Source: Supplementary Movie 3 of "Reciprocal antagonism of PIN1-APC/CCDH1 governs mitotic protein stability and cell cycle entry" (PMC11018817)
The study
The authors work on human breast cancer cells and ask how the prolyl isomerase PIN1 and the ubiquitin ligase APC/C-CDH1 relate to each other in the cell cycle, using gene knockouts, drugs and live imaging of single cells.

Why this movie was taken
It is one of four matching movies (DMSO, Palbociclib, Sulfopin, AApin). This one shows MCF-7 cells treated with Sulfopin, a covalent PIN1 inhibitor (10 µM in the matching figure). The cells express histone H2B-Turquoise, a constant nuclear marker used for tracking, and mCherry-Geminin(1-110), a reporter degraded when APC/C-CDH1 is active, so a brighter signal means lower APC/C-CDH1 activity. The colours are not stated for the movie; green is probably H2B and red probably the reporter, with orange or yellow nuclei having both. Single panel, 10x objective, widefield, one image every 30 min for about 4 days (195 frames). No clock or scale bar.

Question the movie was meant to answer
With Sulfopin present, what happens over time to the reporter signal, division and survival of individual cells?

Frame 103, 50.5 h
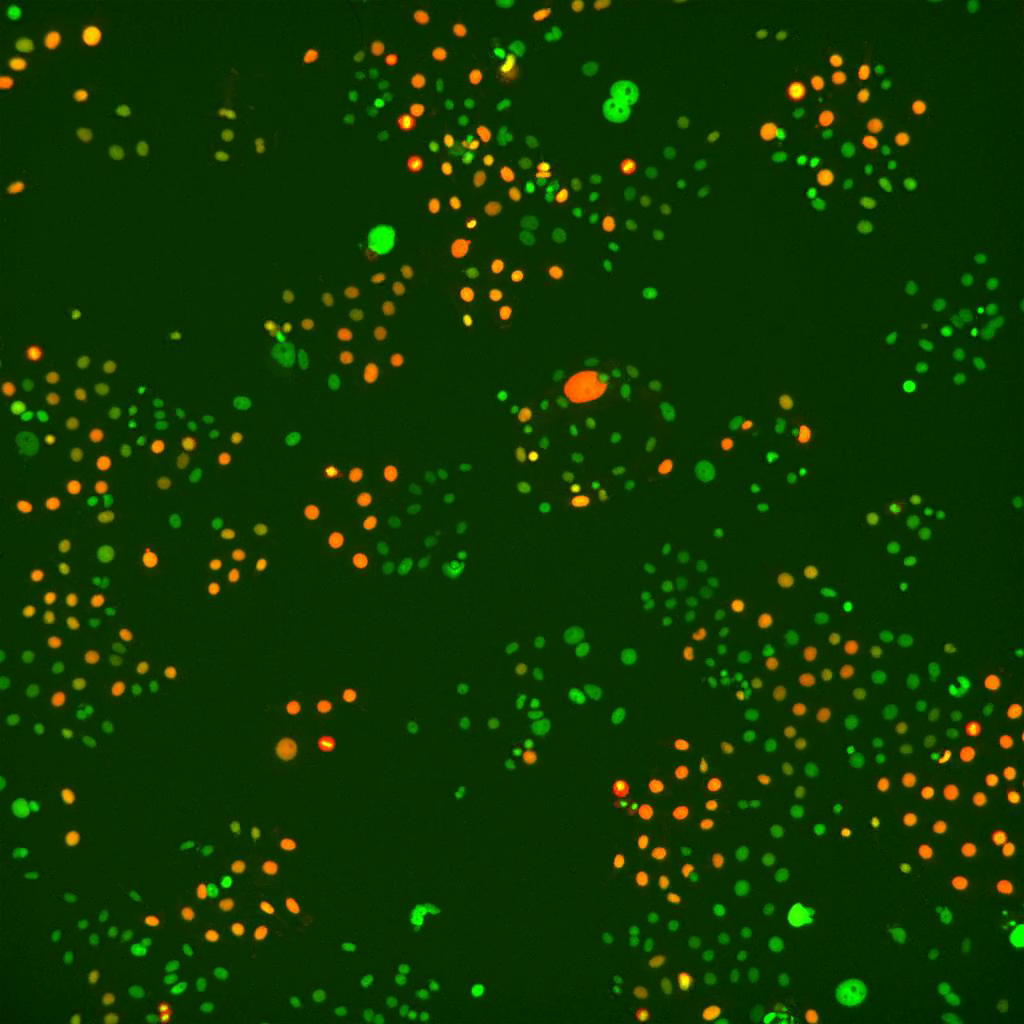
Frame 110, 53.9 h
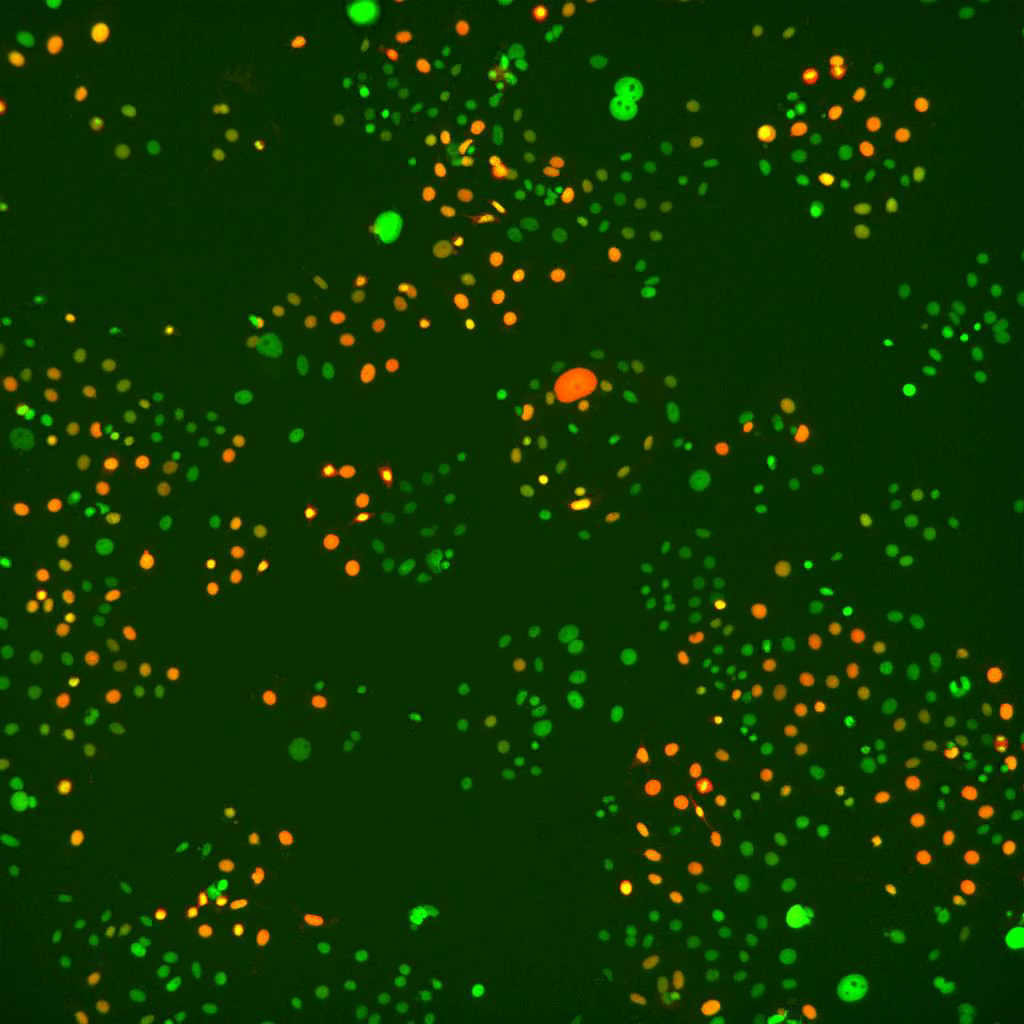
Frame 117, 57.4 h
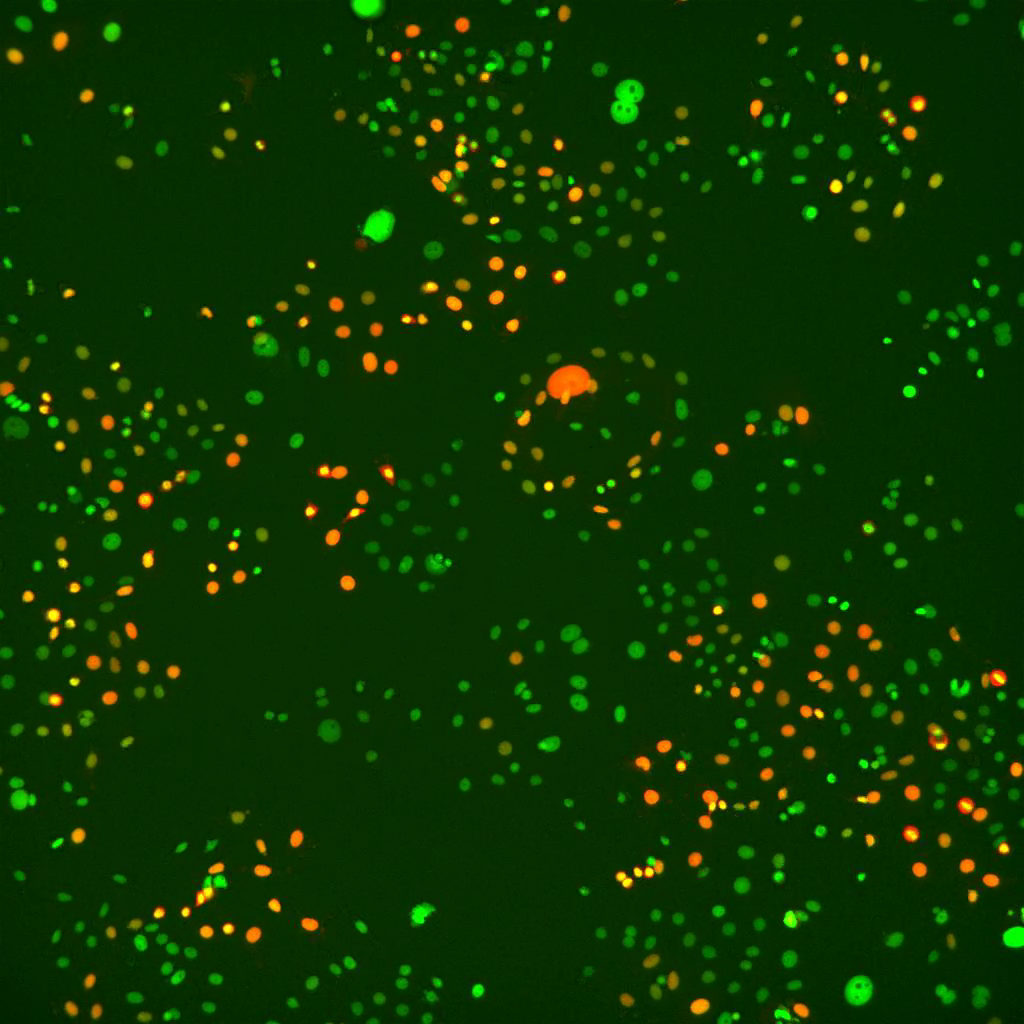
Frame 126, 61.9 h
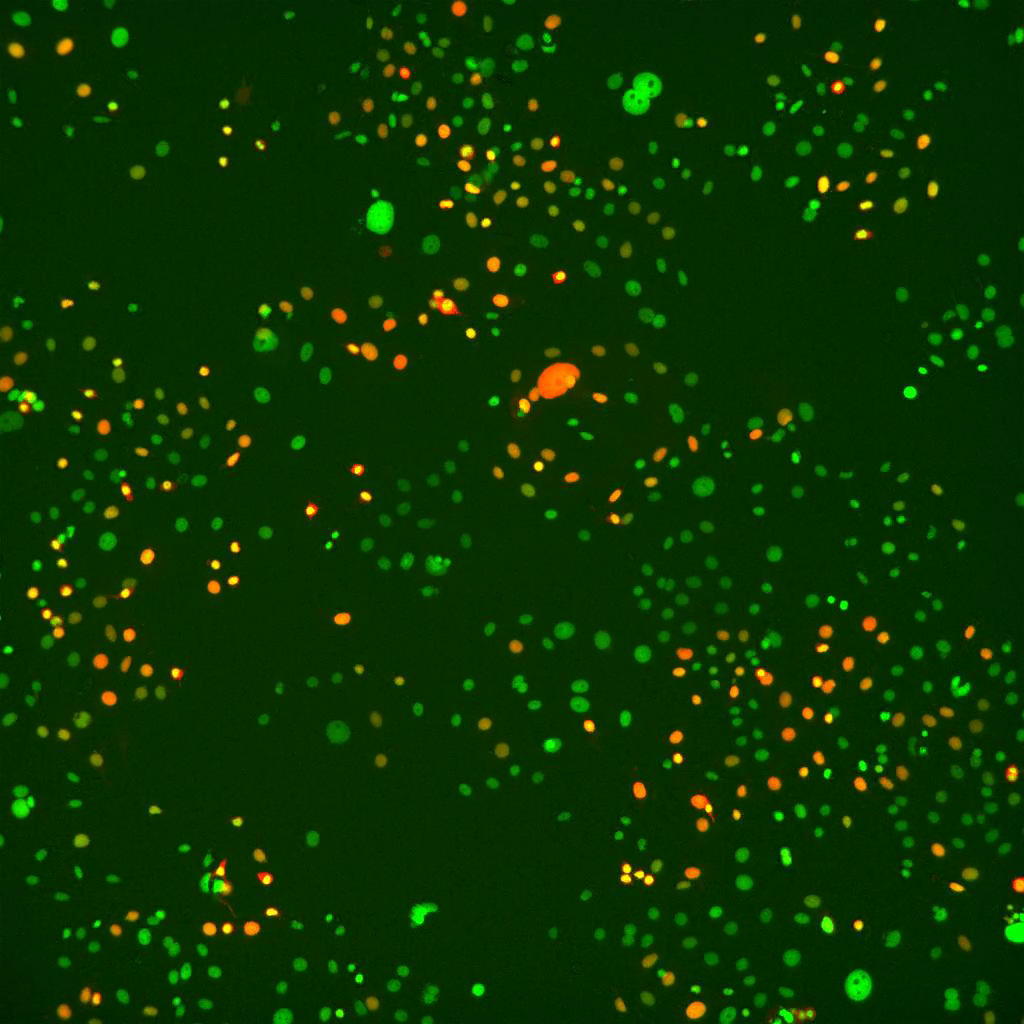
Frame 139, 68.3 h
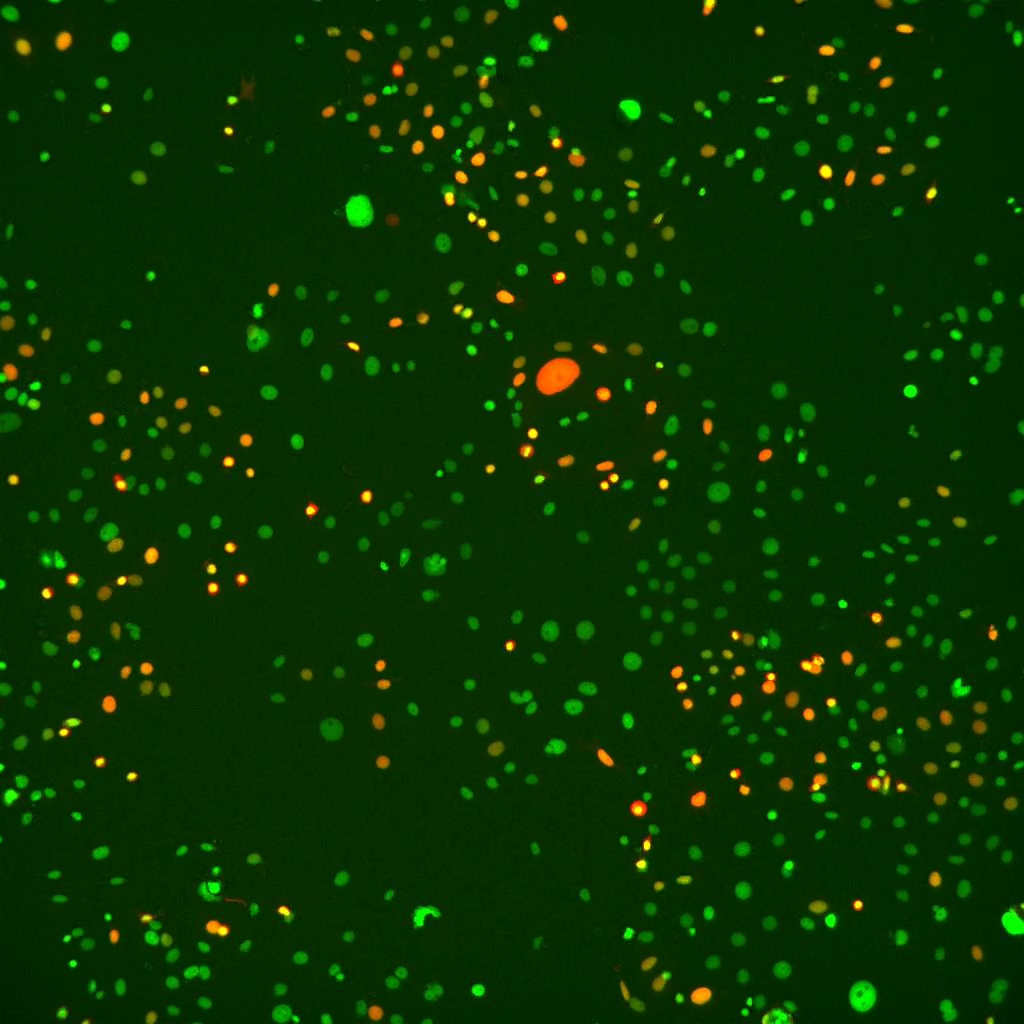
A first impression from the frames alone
Geminin reporter lost over hours from nuclei that stay single, suggesting G2 exit without mitosis. Frames: some smooth reporter-positive nuclei dim over about 2-4 h, one over about 7 h, with no rounding or daughters, whereas mitotic cells clear the reporter within a frame or two. By 60-70 h this is about as common as recognisable reporter-positive division, but it is rare in DMSO according to the notes. Known elsewhere: p21 and EMI1 loss after DNA damage can switch on APC/C-CDH1 in G2 (PMC5007458). Inference: PIN1 inhibition may lower the barrier to this switch, so the final reporter-low population would include 4N cells that skipped mitosis as well as G1 cells. Reduced reporter synthesis with slow turnover is an alternative.

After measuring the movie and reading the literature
Some drug-treated cells seem to skip division
About a day after a PIN1-blocking drug was added, 26 breast cancer nuclei in one filmed field lost their S/G2 marker over a few hours and stayed as single nuclei (against 61 clear divisions), which was rare in the untreated field (6 against 599).

Normally this Geminin reporter builds up through S and G2 and is cleared at the end of mitosis. The question was whether some nuclei in Sulfopin lose it slowly without dividing. They do. The clearest is a large round nucleus that fades from orange to green over about 4 h while its neighbour forms a metaphase plate, splits and clears its reporter within one or two frames.

I tracked the nuclei in all four movies. In frames 98-195 the Sulfopin field gave 26 slow single-nucleus losses against 61 clear mitotic exits; DMSO gave 6 against 599. Without my stricter mitotic filter the contrast is 30:113 against 6:700. A random sample agrees: about 6 of 36 positive nuclei faded singly in Sulfopin, 0 of 36 in DMSO. Total H2B is conserved through the loss (0.98, against 0.47 at division), so these are not missed divisions. The half-time is about 1 h.

Before fading, H2B grew as much as in cells that divided (1.73 and 1.72 fold) and nuclei had been reporter-positive for 20 rather than 13 h; none of 25 re-accumulated reporter. This fits exit from late S or G2, but H2B is only a proxy for DNA and neither value reaches two.

Fig. 5c places drug at 24 h, so the first day is an internal control: 2:104 before drug, 1:142 in the next day, then the rise. The delay points to an indirect route. The cause is where the case weakens. AApin, the other PIN1 inhibitor, showed no significant rise over its own pre-drug rate (p=0.17), its published flow profile shows few S/G2/M cells by 96 h, and spontaneous events in DMSO look the same. CDH1 dependence, DNA content and p21 could not be tested, and there is one Sulfopin field. APC/C-CDH1 proteolysis is likely; PIN1 specificity is unproven.

The paper plots the behaviour without naming it: Fig. 5c contains streaks that end in neither division nor death, and Fig. 5b shows reporter-low cells to 4N after AApin and in PIN1 knockout. The text calls the outcome G0/G1 arrest. The event itself is known: CDK4/6 inhibition does it in an MCF7 line with matching reporters (PMC10338338), and PARP inhibition drives MCF7 out of G2 (PMC12871375). What is new is its frequency and delay under Sulfopin, in one field: a new case of a known kind.

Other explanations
1. Reporter synthesis stops and ordinary turnover follows: about 15-20%. Against: half-time about 1 h with H2B unchanged. Not excluded: APC/C-independent turnover was not measured.
2. General p53/p21-type stress exit or an off-target effect of a covalent drug, not PIN1-specific: about 50%; compatible with G2 exit. For: spontaneous events in all fields, one-day delay, AApin negative. Against imaging stress alone: DMSO is described under the same imaging protocol.
3. S-phase exit with partly copied DNA: about 25%. H2B growth of 1.45-2.2x cannot separate late S from G2.
4. Giant-cell endocycling only: about 5%. Giants do this in the other movies too, but the excess remains without them, 24:61 against 4:582.
5. Missed divisions, slippage, focus loss: <3%. H2B 0.98 against 0.47, no compaction over 4-9 frames.
6. Bleaching: rejected; neighbours stay bright in the same frames.

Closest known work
Nearest, opened: PMC10338338 (Nature 2023). Up to 15% of post-restriction-point MCF-10A cells reactivate APC/C without mitosis after mitogen loss, MEK or CDK4/6 inhibition, with 4N DNA; Supplementary Video 4 shows an MCF7 cell with H2B-mTurquoise and an APC/C reporter under CDK4/6 inhibitor. Same event, near-identical system. What is left as new: its frequency and one-day delay under Sulfopin, in one field.
Opened: PMC12871375 (preprint 2026), 41% of talazoparib-treated MCF7 leave from G2 to a polyploid G0, p21-linked; genotoxic trigger. PMC5007458, exit in antephase after DNA damage, depending on EMI1; different trigger and cells.
Abstract only: PMC5418196, PMC12316910, G2 exit after DNA damage.
Source PMC11018817 (opened); preprint PMC9882653 (not opened).
Recalled, unverified: PIN1 protecting EMI1 in G2; search 33 did not return it. No PIN1-inhibitor mitosis-skipping paper found in checks, which is a limited search.

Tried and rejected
AApin as a second PIN1 inhibitor: no significant rise over its pre-drug rate (p=0.17), and 5 of 26 followed AApin nuclei re-raised the reporter (Sulfopin 0 of 25), so it is not claimed as a repeat. Raw 'fast' events include swaps with dying nuclei; both filtered and unfiltered ratios are given. False slow events removed: merge with a dead yellow body, tracking gap, condensed fragment, incomplete loss. Giant nuclei, focus, bleaching and missed divisions tested and rejected as the cause of the excess.

